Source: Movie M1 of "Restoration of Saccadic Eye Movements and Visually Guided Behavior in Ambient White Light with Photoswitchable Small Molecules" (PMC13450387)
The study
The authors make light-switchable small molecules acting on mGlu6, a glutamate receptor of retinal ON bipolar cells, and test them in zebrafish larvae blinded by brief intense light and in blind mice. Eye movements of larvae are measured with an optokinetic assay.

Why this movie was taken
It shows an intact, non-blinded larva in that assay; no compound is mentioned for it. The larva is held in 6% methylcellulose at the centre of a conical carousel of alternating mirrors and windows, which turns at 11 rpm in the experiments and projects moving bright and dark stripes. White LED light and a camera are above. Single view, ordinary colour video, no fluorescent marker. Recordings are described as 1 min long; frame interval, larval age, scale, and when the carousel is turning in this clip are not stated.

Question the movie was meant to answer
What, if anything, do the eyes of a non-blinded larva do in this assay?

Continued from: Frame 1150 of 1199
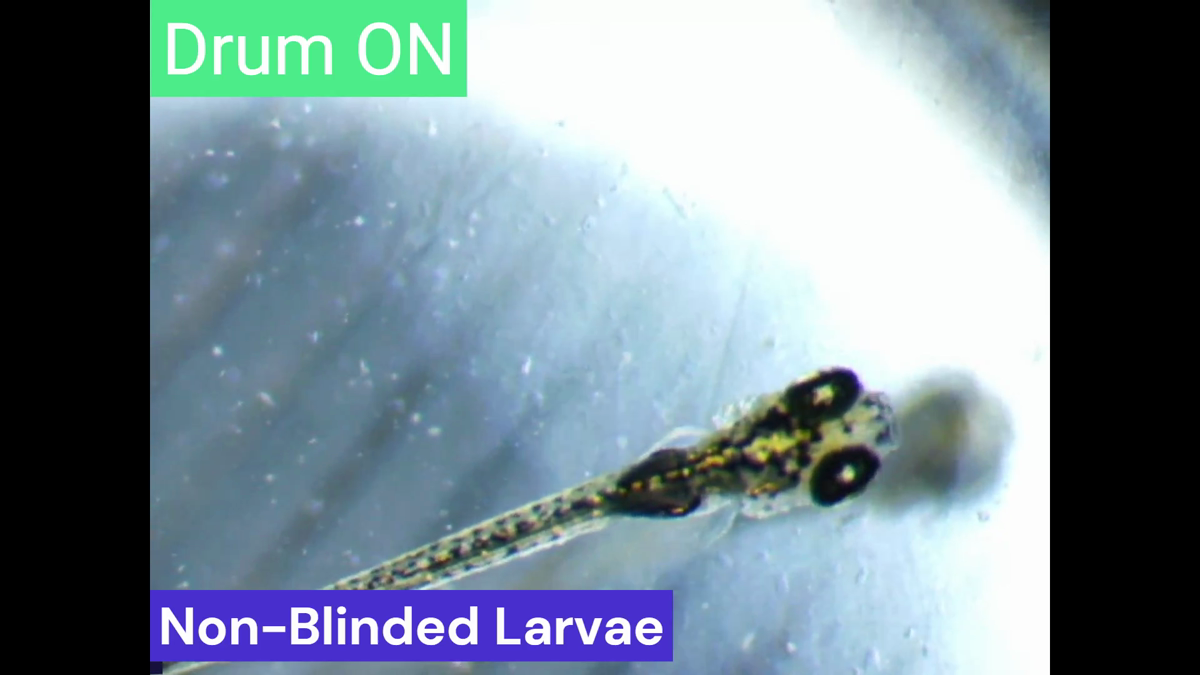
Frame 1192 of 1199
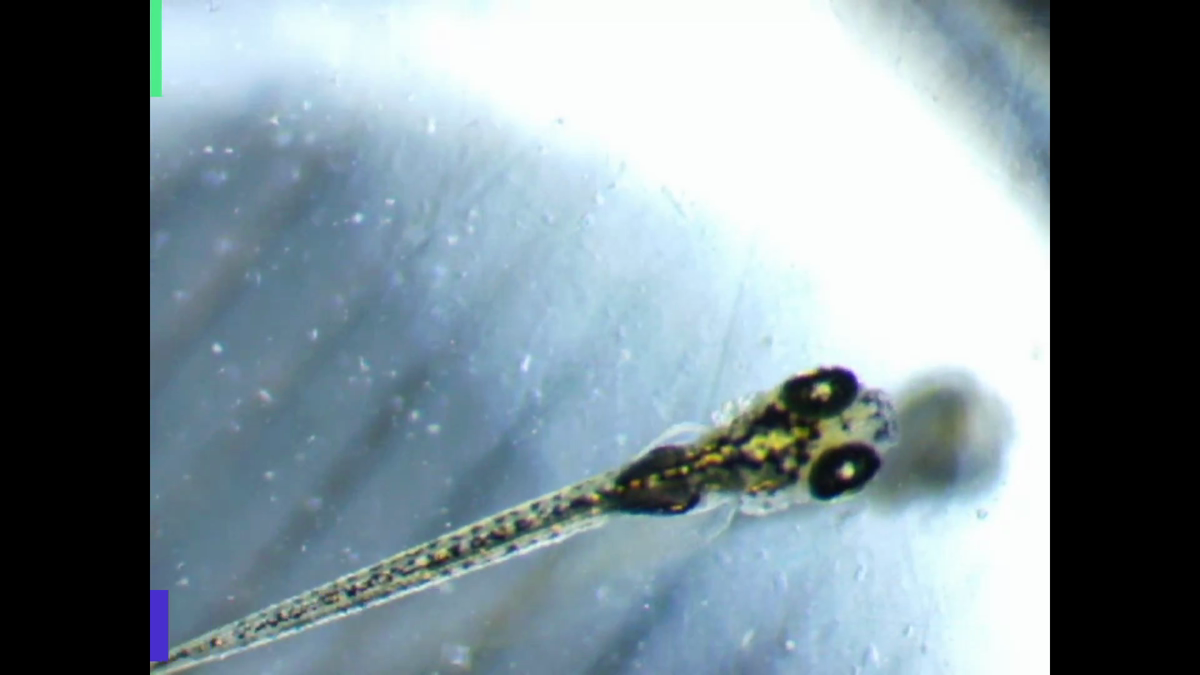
The intact larva carries its last slow phase further: both eyes turn gradually toward its right, the right eye's front moving outward by about 6 degrees and the left's inward by about 10. No reset is seen. A brief jolt moves the larva and its surroundings together, with no swimming bend of the trunk, and the eyes keep drifting through it.

Gaze ends a few degrees left of centre, so elastic recoil could have helped here. The early slow phases that crossed centre, and the steady speed of nearly all of them, argue that visual motion drive through the right abducens pathway does most of the work. If the clip spans a minute, this took about 2 s, or 3 to 4 degrees per second. The drift continues as the drum caption leaves, so its removal gives no evidence that the stimulus stopped.

Overall, the repeated rightward drift with leftward resets strongly suggests a working, low-gain optokinetic response. Without a readable stripe direction or a stationary-drum comparison, the visual cause remains inferred.

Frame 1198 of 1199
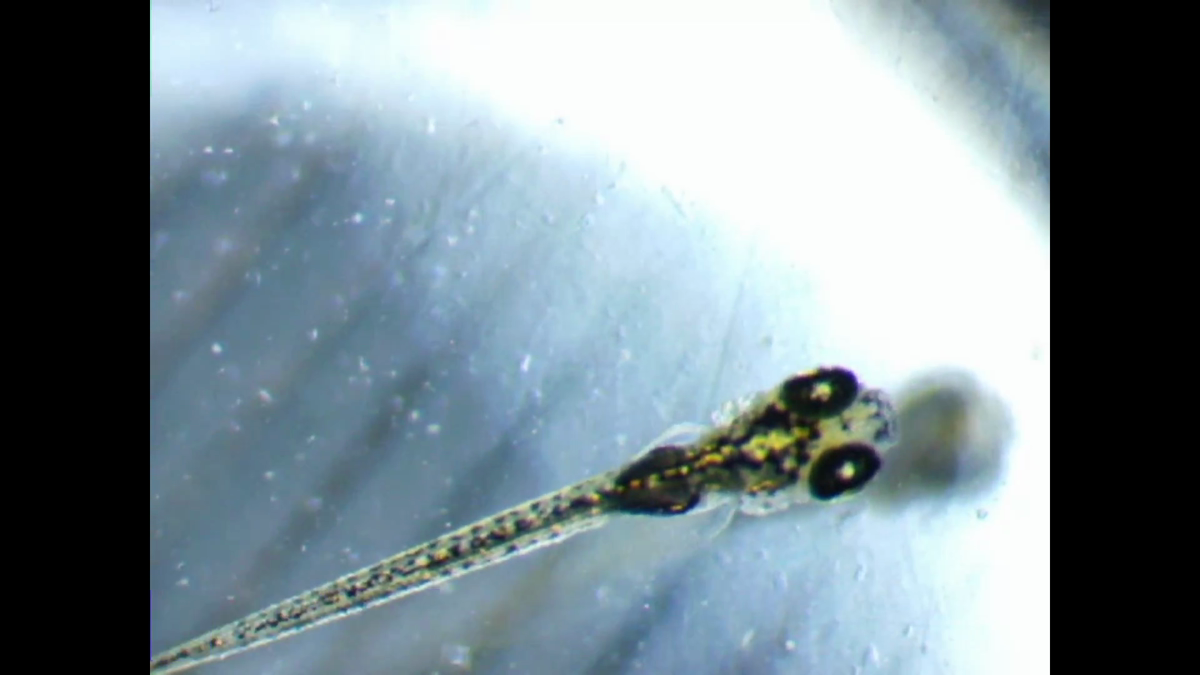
The intact larva shows almost no further eye movement in these last few frames: both eyes stay within a degree or two of the gaze reached by the latest slow phase, no reset fires, and the head and trunk keep their posture. If the clip spans a minute, only about 0.3 s passed, so tracking at the usual 3 to 4 degrees per second would add about 1 degree, near the limit of measurement. The larva is therefore probably still tracking slowly, though it may briefly be holding its gaze, and the clip ends partway through a cycle, before the next expected reset.

The final captions slide away without an accompanying change in the eyes, so this ending cannot serve as a stimulus-off test. A drum stop would be informative only if the recording ran for several more seconds, long enough to show whether the rightward drift and leftward resets cease. The visual cause of the rhythm remains inferred.

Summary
The intact larva turns its eyes in a repeating rhythm: both drift slowly toward its right, then jump back to its left. In known optokinetic circuitry, retinal motion signals pass through the pretectum to abducens and oculomotor neurons, which drive the slow phase, and hindbrain burst neurons fire the reset. ON bipolar cells, using mGlu6 among other pathways, probably supply much of the input.

Nine resets occur, near frames 174, 282, 450, 573, 683, 792, 883, 1000 and 1115, all leftward and about 13 to 23 degrees in size. Cycles last about 91 to 168 frames. Slow phases cover about 14 to 27 degrees and are strikingly uniform: the two eyes together turn about 17 degrees per 100 frames in every cycle, with no consistent slowing and no fatigue. If the 1199 frames span one minute, that is about 3.4 degrees per second, with the first reset at about 8.7 s and the last at about 56 s. The larva does not visibly swim.

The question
The eyes of this non-blinded larva turn together in repeated slow drifts and fast opposite resets, as expected of a working optokinetic response. The movie answers clearly what the eyes do, but only partly why. Resets away from centre, and early drifts that pass centre at undiminished speed, argue for active drive rather than elastic recoil. Constant direction argues against spontaneous saccades, which repeat the previous direction only about a quarter of the time in other larval work (PMC8260785). The stripes' direction cannot be read, however, and this movie has no usable stationary-drum period, since the captions come and go without a matching change in the eyes. One larva cannot show how typical this is, or mGlu6's share.

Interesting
1. The eyes cover only about 5% of the drum's rotation at 11 rpm if the clip spans a minute. Visual motion drive is probably too weak at this speed, because fast resets show that the muscles can move faster. The timing is uncertain: the whole preparation jolts about every 181 frames, and if each drum turn causes one jolt, the clip lasts nearer 36 s and the figure is about 8 to 9%. Gain is low either way. Slower drums and varied stripe contrast would test it.

2. Resets return gaze to a fairly constant leftward position, about 11 to 17 degrees from the body axis, but start from anywhere between centre and about 12 degrees right. A fixed eccentricity limit therefore fits poorly. Once-per-turn pacing would also need equal cycles, and the jolts fall at scattered points of the cycle. A variable build-up in hindbrain neurons is a plausible alternative. Confidence is moderate; changing drum speed would show whether reset times follow the turn.

3. In the companion movie, an untreated blinded larva makes saccades that nearly always alternate left and right, with gaze held or drifting slowly between them, and does so with the drum captioned off and on. That pattern is what spontaneous gaze scanning looks like here, and the intact larva's one-way resets differ from it plainly. This strengthens the optokinetic reading, although it compares one larva with one larva.

